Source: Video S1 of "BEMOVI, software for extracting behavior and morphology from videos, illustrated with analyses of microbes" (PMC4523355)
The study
The authors present a software package (R plus ImageJ) that locates individuals in videos, measures their shape and reconstructs their trajectories. They test it on laboratory microcosms of freshwater ciliates, single-celled protists grown in bacterized medium, alone or in mixed cultures.

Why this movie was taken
It is an example of the raw footage given to the software, without overlay or labels. A 1 mL sample of a microcosm culture was placed in a Sedgewick Rafter counting cell and filmed through a stereomicroscope at 25x magnification. Illumination is dark field, with no stain or fluorescent marker: ciliates, usually transparent in bright field, appear white on black. The medium can also contain debris particles. Single panel. The caption does not say which species, or how many, are present. The paper's stated recording rate is 25 frames per second, so 125 frames would be about 5 s if none were dropped; no clock or scale bar is visible.

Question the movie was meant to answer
What does a microcosm sample look like as raw video, and which objects in it move, how, and with what size and shape?

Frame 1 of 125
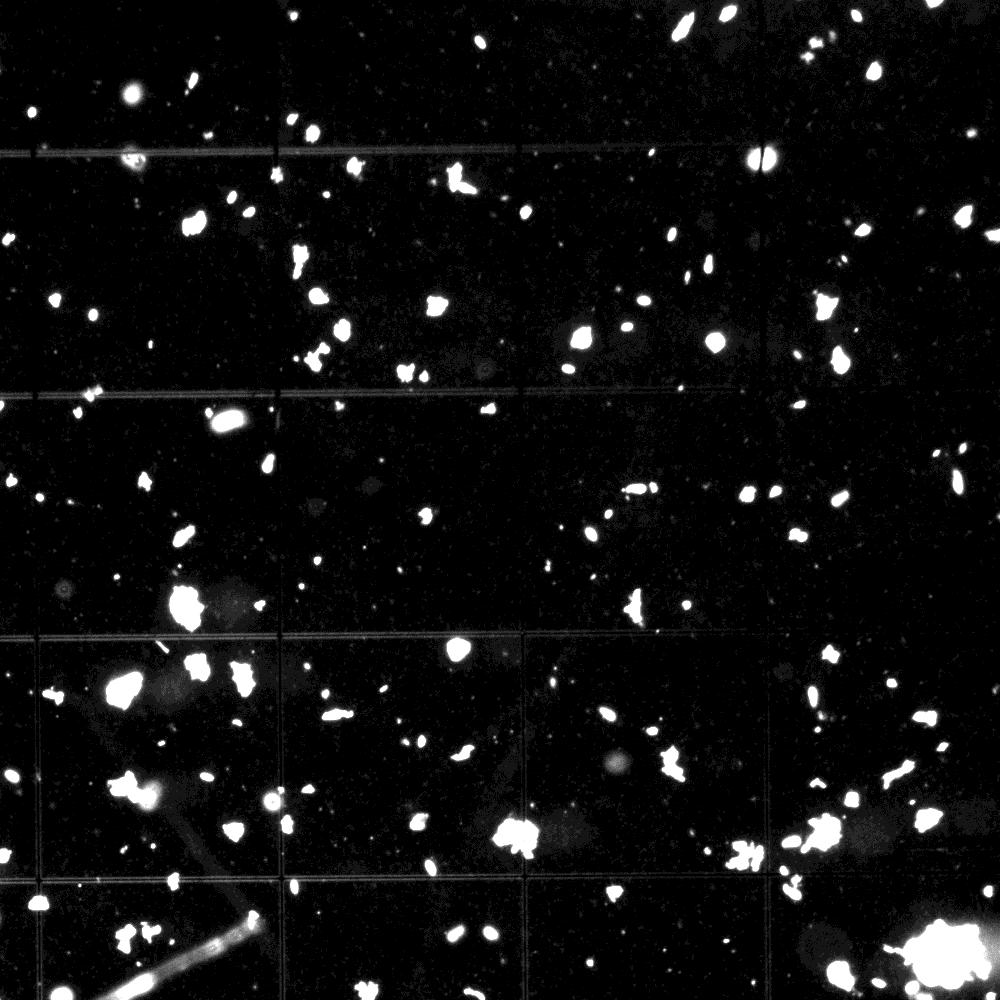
This is a small food web held in a drop of medium: bacteria feed on dissolved and particulate organic matter, and ciliates graze the bacteria or, in some species, other protists. Each ciliate is a single cell covered with cilia. From other work, their coordinated beating, as metachronal waves, drives the cell forward, usually along a helix, while cilia around the mouth sweep in food. Calcium entry can reverse the beat, so the cell backs up and turns (in Paramecium, PMC8208649). At this size viscosity dominates, so a cell stops almost as soon as its cilia do, and sustained travel indicates active swimming.

The sample is crowded with light-scattering bodies. Smooth, compact ovals, some elongated, are the best candidates for ciliates; if the chamber's grid has the usual 1 mm spacing, many are roughly 60–100 µm long, within the ciliate range. Jagged clumps, the largest near a lower corner, are more likely bacterial flocs or detritus, and the long rod is probably a fibre. Blurred discs lie above or below the focal plane, so the population occupies depth.

The ovals point in many directions, with no obvious shared heading. One frame cannot separate living cells from oval debris; the coming frames test which bodies propel themselves.

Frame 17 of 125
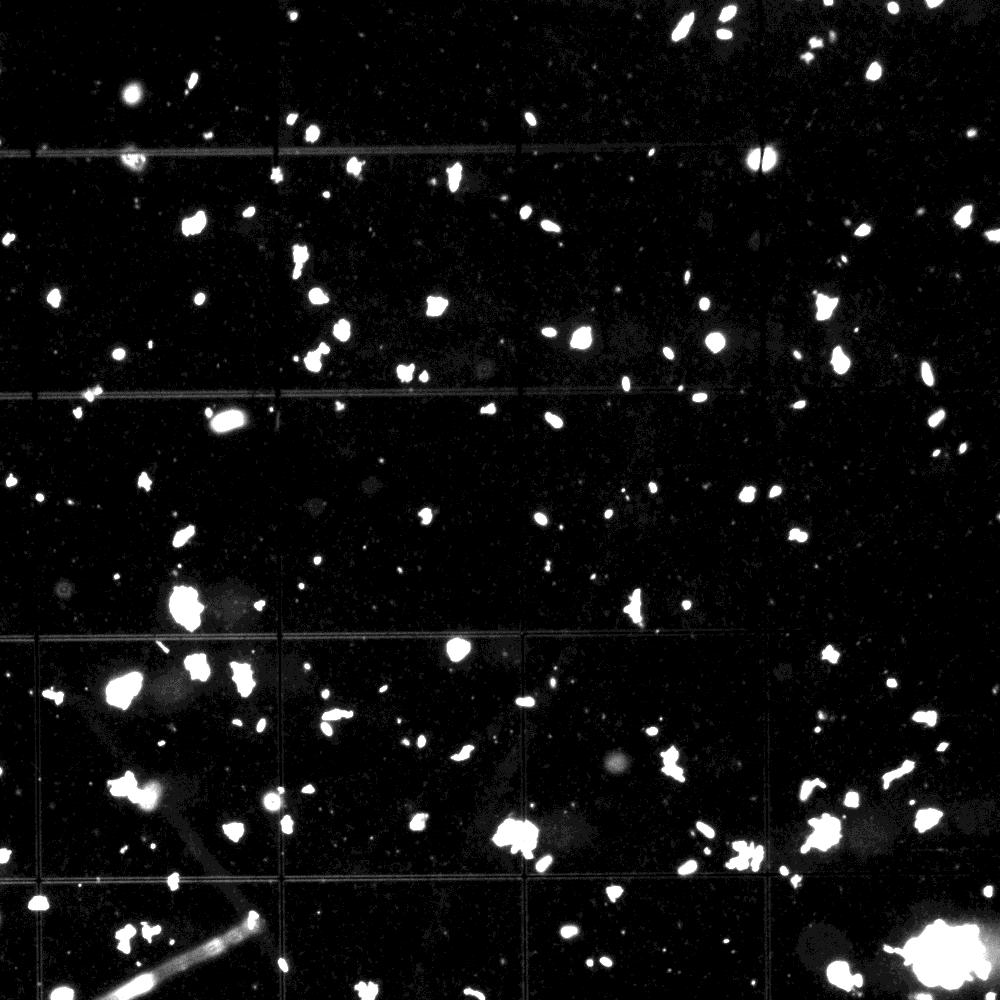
Many ciliates are now swimming under their own power. Cells only a short distance apart travel on different headings while the clumps and fibre beside them stay put, so bulk flow cannot be carrying them. The movers are smooth ovals that mostly advance along their long axis, and several paths bend alternately to either side, as a helix seen in projection would. If the grid is 1 mm and the rate 25 frames per second, faster cells cover 0.5–0.7 mm in 0.64 s, around 10 body lengths per second, while others are less than half as fast.

Three cells break off this forward run. One in the left part of the upper half, one in its right part, and one beside the round body near the largest clump each stop, slip back along their own track by up to about half a body length, pivot and leave on a new heading. This resembles the avoiding reaction of other ciliates, in which cilia briefly reverse; only the third had an obstacle beside it.

One ciliate crosses a compact particle and emerges beyond it, probably passing at another depth rather than feeding. My shape-based sorting needs correcting: several smooth ovals, including large ones, do not move, and may be resting cells, dead cells or debris.

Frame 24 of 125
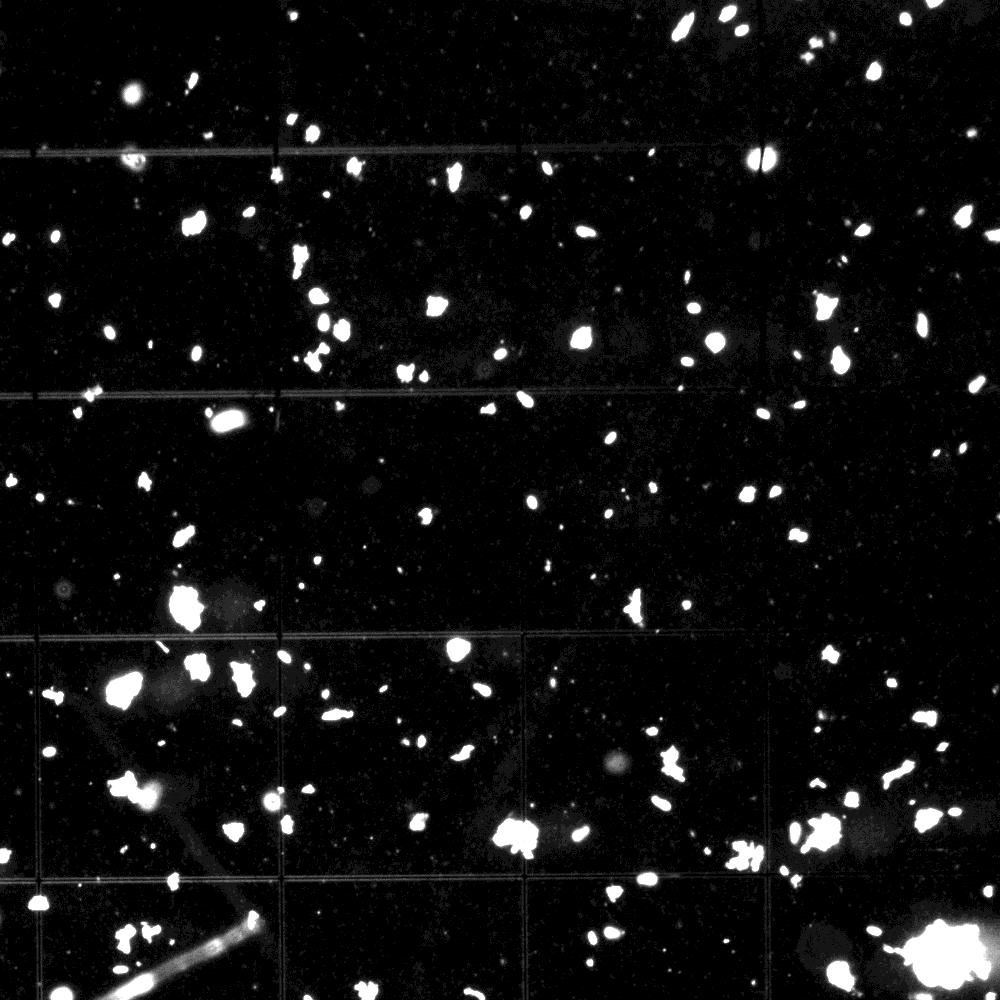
The swimming ciliates are now steering, and their bodies swing round with their paths. In the upper half, one cell first heads toward the lower edge and then veers about 45° to its right, while a neighbour swimming sideways bends toward the same edge. Neither pauses or backs up, so an avoiding reaction with full ciliary reversal looks unlikely in these two. A helical path seen in projection, or uneven beating around the body, probably explains the curves. If the grid is 1 mm and the rate 25 frames per second, both average roughly 0.8–1 mm/s over 0.28 s.

Just above them, a slow ciliate barely advances as its outline goes from upright to rounded to sideways, then creeps off along its new long axis. It is probably tilting through depth or turning in place; a brief reversal is possible but not visible. In the left part of the same half, the cell that had turned back completes its pivot and swims off along its new axis at about 0.35–0.4 mm/s, so its thrust is forward again.

Near the large lower clumps, an arched body proves to be a ciliate overlapping a small particle: the cell swims clear and the particle stays. Another cell leaves a clump's edge. Neither contact shows feeding.

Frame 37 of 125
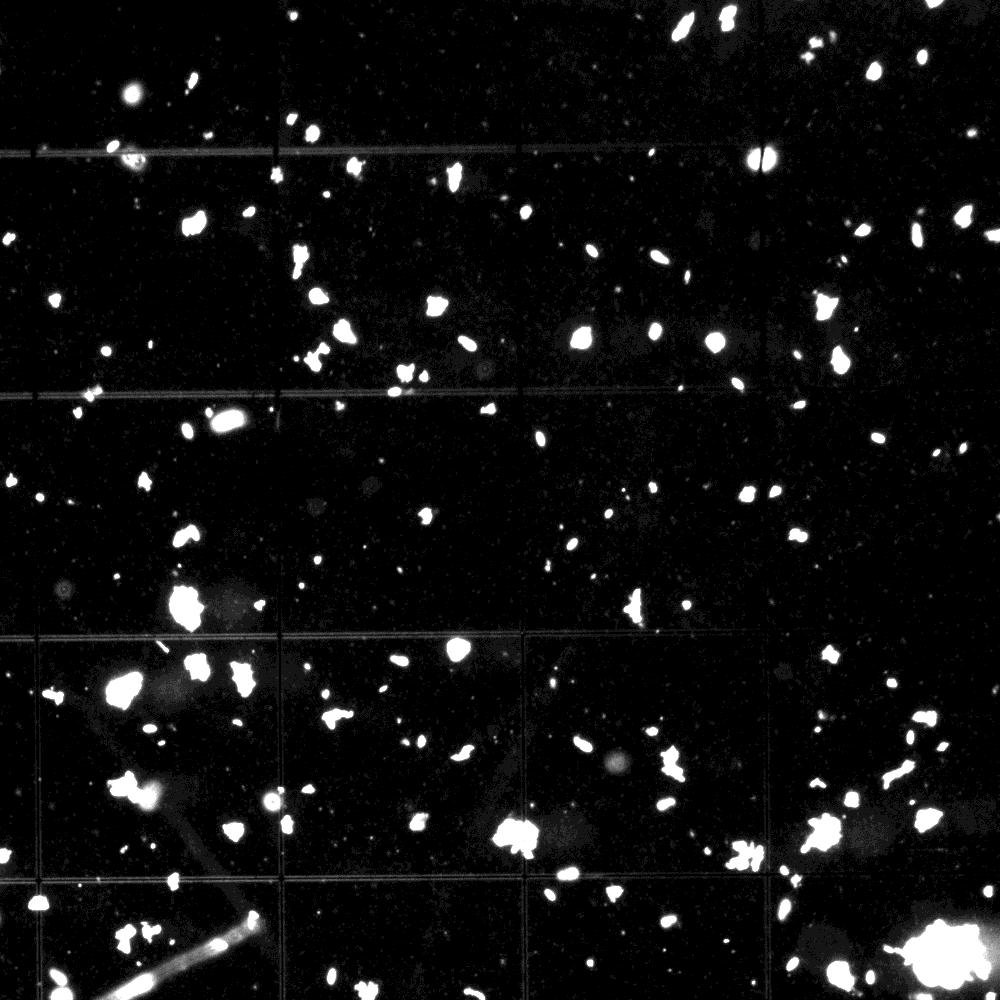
Most ciliates keep swimming forward at a steady rate, and their cilia seem to go on beating whether or not something lies nearby. In the lower half, one cell leaves the side of a large clump while another approaches on a nearly opposite heading. They pass about two body lengths apart without any clear swerve, pause or reversal. If the grid is 1 mm and the rate 25 frames per second, each averages roughly 0.7–0.8 mm/s over 0.52 s. The oncoming cell then crosses the blurred disc and leaves on almost the same line, with the disc unmoved. The two probably lie at different depths, so nothing shows they touched.

The exception is the cell in the left part of the upper half that turned back earlier. It stops again and retreats tail first by about one body length within 0.2 s, its outline still oval and nearly in line with its path, then swings round and almost halts. No obstacle is visible beside it, so this is probably a spontaneous avoiding reaction, with a short reversal of the ciliary beat.

Another ciliate curves gently as it skirts a motionless round body. Surface contact or flow close to that body could turn it, but the ordinary helical path would look much the same. A fourth slips from beside a clump past small particles, which stay behind, so I still see no feeding.

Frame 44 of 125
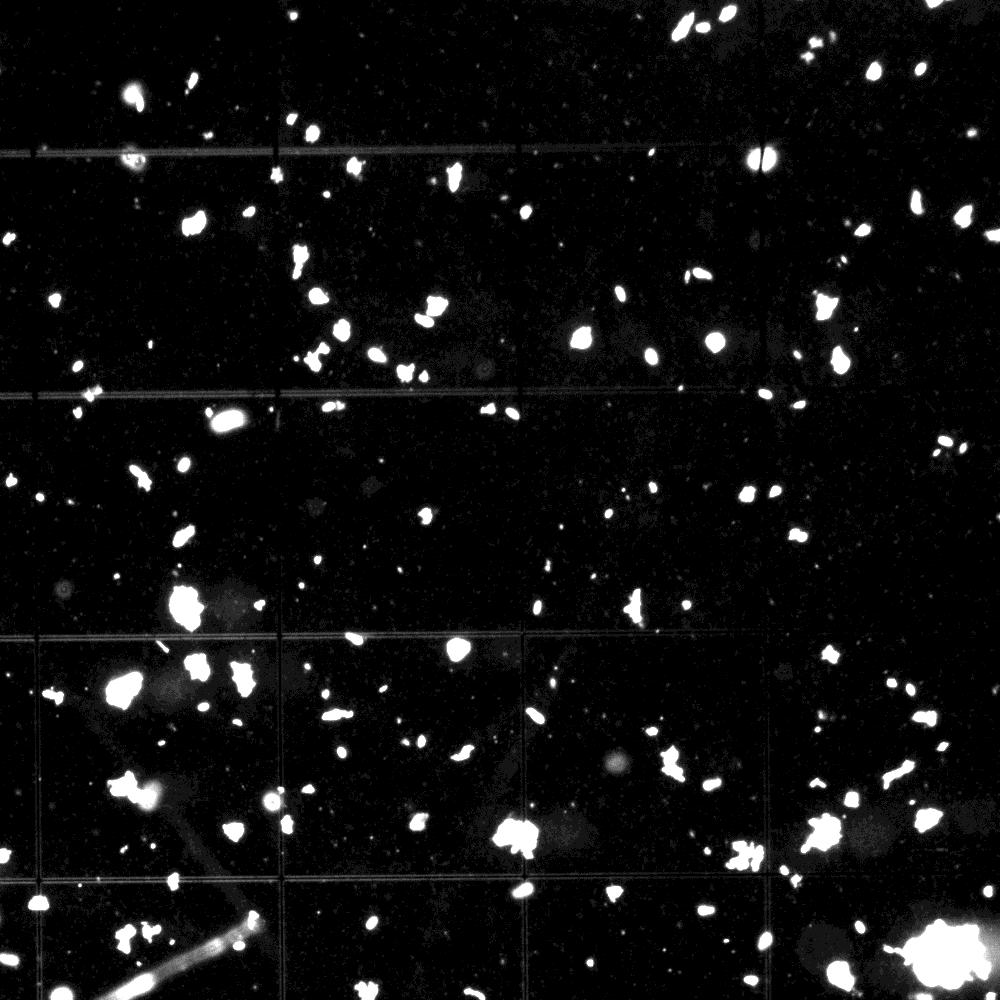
The ciliates mostly keep swimming forward, but one now loses speed. In the left half, this cell heads toward an oncoming ciliate that has just left a clump. If the grid is 1 mm and the rate 25 frames per second, it falls from about 0.7 mm/s to 0.2 mm/s within a few frames, without backing up. Because cells hardly coast at this scale, its thrust in the viewing plane must have dropped: its cilia may be beating more weakly, or the cell may be tilting through depth, as its slightly rounder outline suggests. The oncoming cell passes within about two body lengths and keeps going, bending away to overlap a small particle. The timing hints at a response, but one encounter cannot show it.

Elsewhere, a ciliate crosses a particle at a steady 0.9 mm/s and another swims clear of a compact body, which stays behind. Neither pauses, so feeding remains unsupported.

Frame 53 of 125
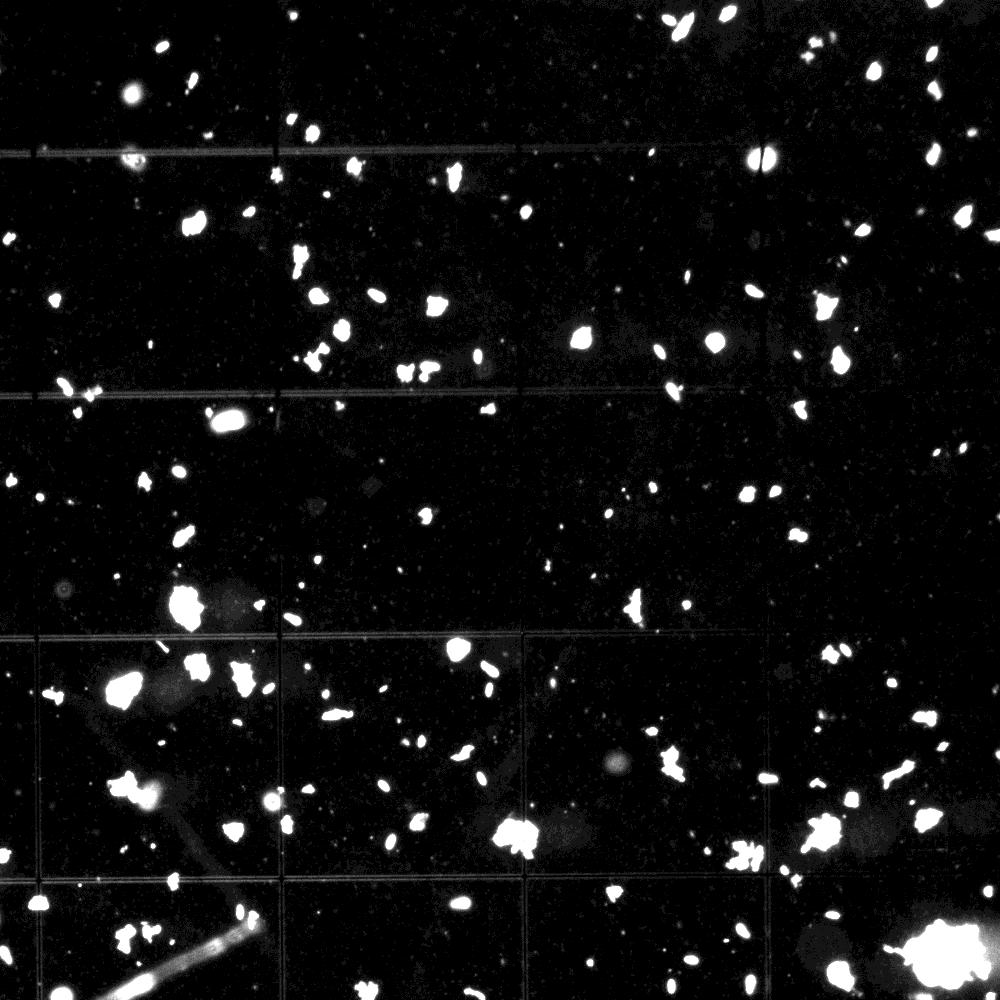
Two ciliates cross paths in the lower half, and both seem to keep beating forward through the encounter. Their outlines merge briefly, then separate, with the longer cell still tilted on its original heading and the smaller one continuing past it. If the grid is 1 mm and the rate 25 frames per second, they average about 0.8 and 1.1 mm/s. Neither visibly backs up, so they probably passed at different depths; a firm frontal collision, which in other ciliates can trigger reversal, is unlikely.

Near the middle, a ciliate curves about 50° while crossing a small particle at nearly constant speed. The particle stays behind, so contact-induced steering is possible, but an ordinary curved path would look similar. Another cell crosses one particle and already overlaps the next, again without evidence of feeding.

The slowed ciliate in the left half now turns back. It first speeds up again to about 0.4 mm/s, stops, then moves off in almost the opposite direction, its long axis swinging right round within about 0.25 s. Its net progress of 0.03 mm hides this out-and-back path. It slips back slightly before the pivot, as in a weak avoiding reaction, but its outline is then nearly round, so a turn through depth could look the same. The neighbour had already gone by, so the trigger is unknown.

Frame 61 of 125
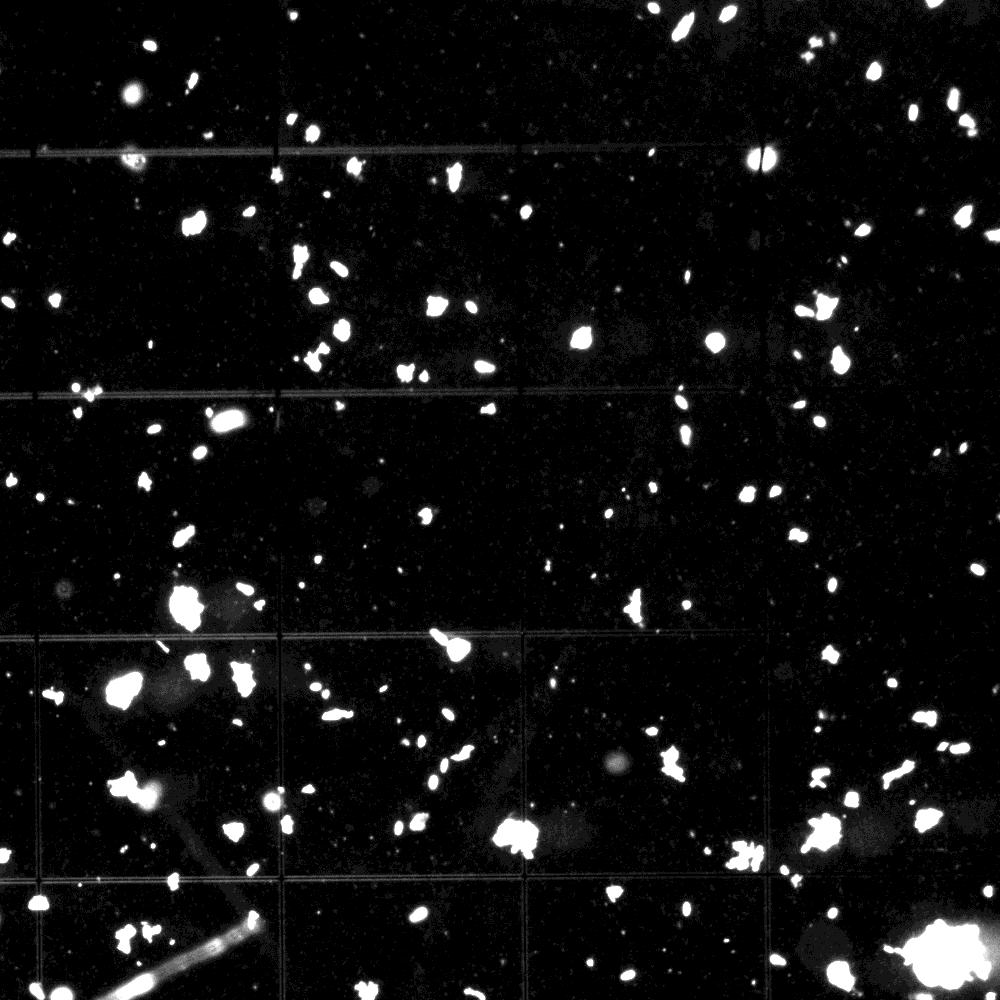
The ciliates keep their forward thrust when they overlap other bodies, so most of these overlaps are probably passages at different depths. Just below the middle, one swims over the large round body and emerges on the opposite side on almost the same line. If the grid is 1 mm and the rate 25 frames per second, it averages about 0.8 mm/s, leaving the body in place; a cell blocked at its front would have stopped or turned. Nearby, two ciliates on steeply crossing headings meet beside one particle, briefly share an outline and separate without a clear reversal.

In the upper left, by contrast, a ciliate with nothing visible in its way does reverse. It slows from about 0.7 mm/s, slips back at roughly 0.3 mm/s with its outline still elongated, swings its axis through about 130° and swims off the other way at 0.7 mm/s, all within some 0.3 s. Backing, pivoting and leaving on a new heading match the avoiding reaction of other ciliates.

Toward the right, a cell leaving a clump curves about 60° while slowing only modestly, as expected for a helical path seen in projection, although unequal ciliary thrust could also turn it. Above it, another leaves a particle at only 0.3 mm/s, so it is either swimming weakly or tilted through depth. In the upper half, two swim in tandem on similar headings, but one pair cannot show following.

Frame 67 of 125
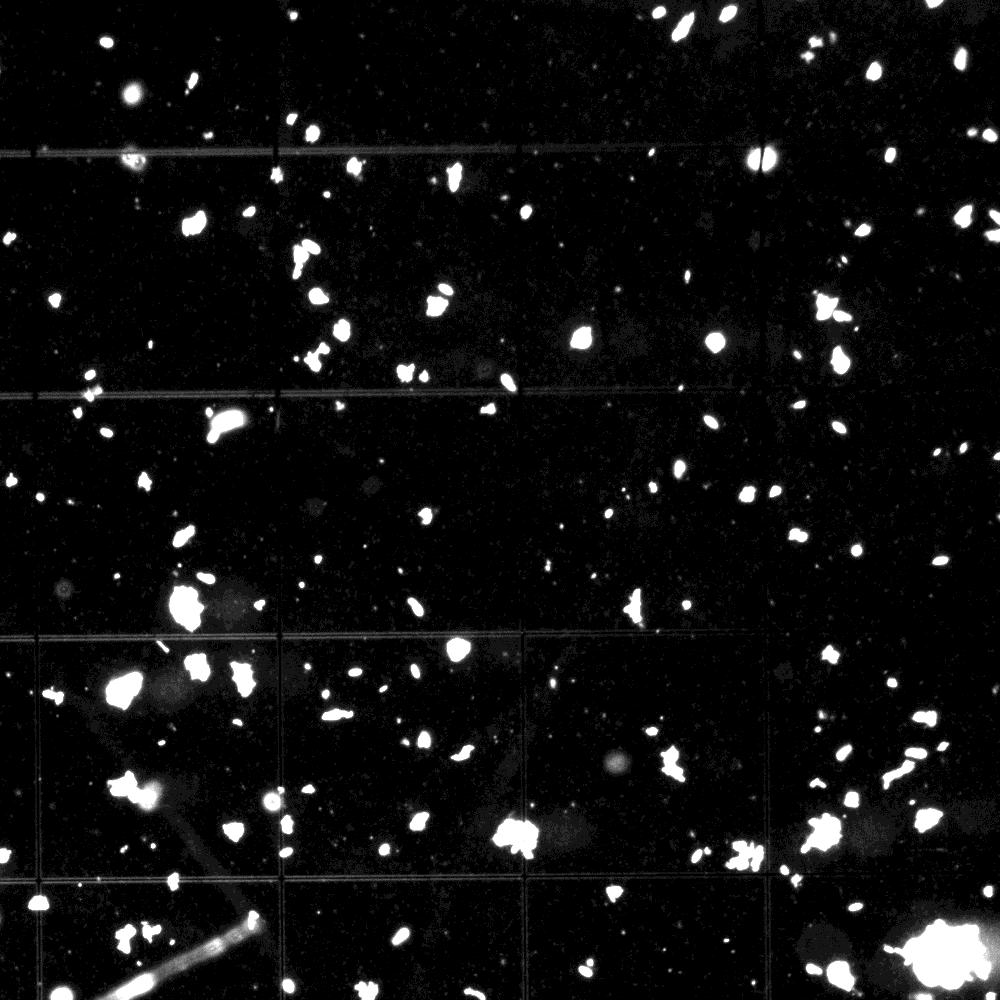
The ciliates steer independently, which weakens any suggestion of following. In the upper half, two cells that were lined up one behind the other now swim apart, their headings about 60–70° different, though each averages roughly 0.6 mm/s if the grid is 1 mm and the rate 25 frames per second. Their separation without slowing fits cells that merely shared a course for a moment.

In the lower half, two oppositely heading ciliates pass side by side less than a body length apart, and both carry on. Even if they felt each other's flow, it triggered no visible reversal. Nearby, two other cells curve gently to the same side as they swim, one of them the cell that crossed the large round body. A helix seen from the side bends alternately both ways, so arcs this short say nothing about its handedness.

On the right, a ciliate crosses a clump and emerges beyond it, while in the left half a slower one reaches a compact oval's edge. Neither shows feeding.

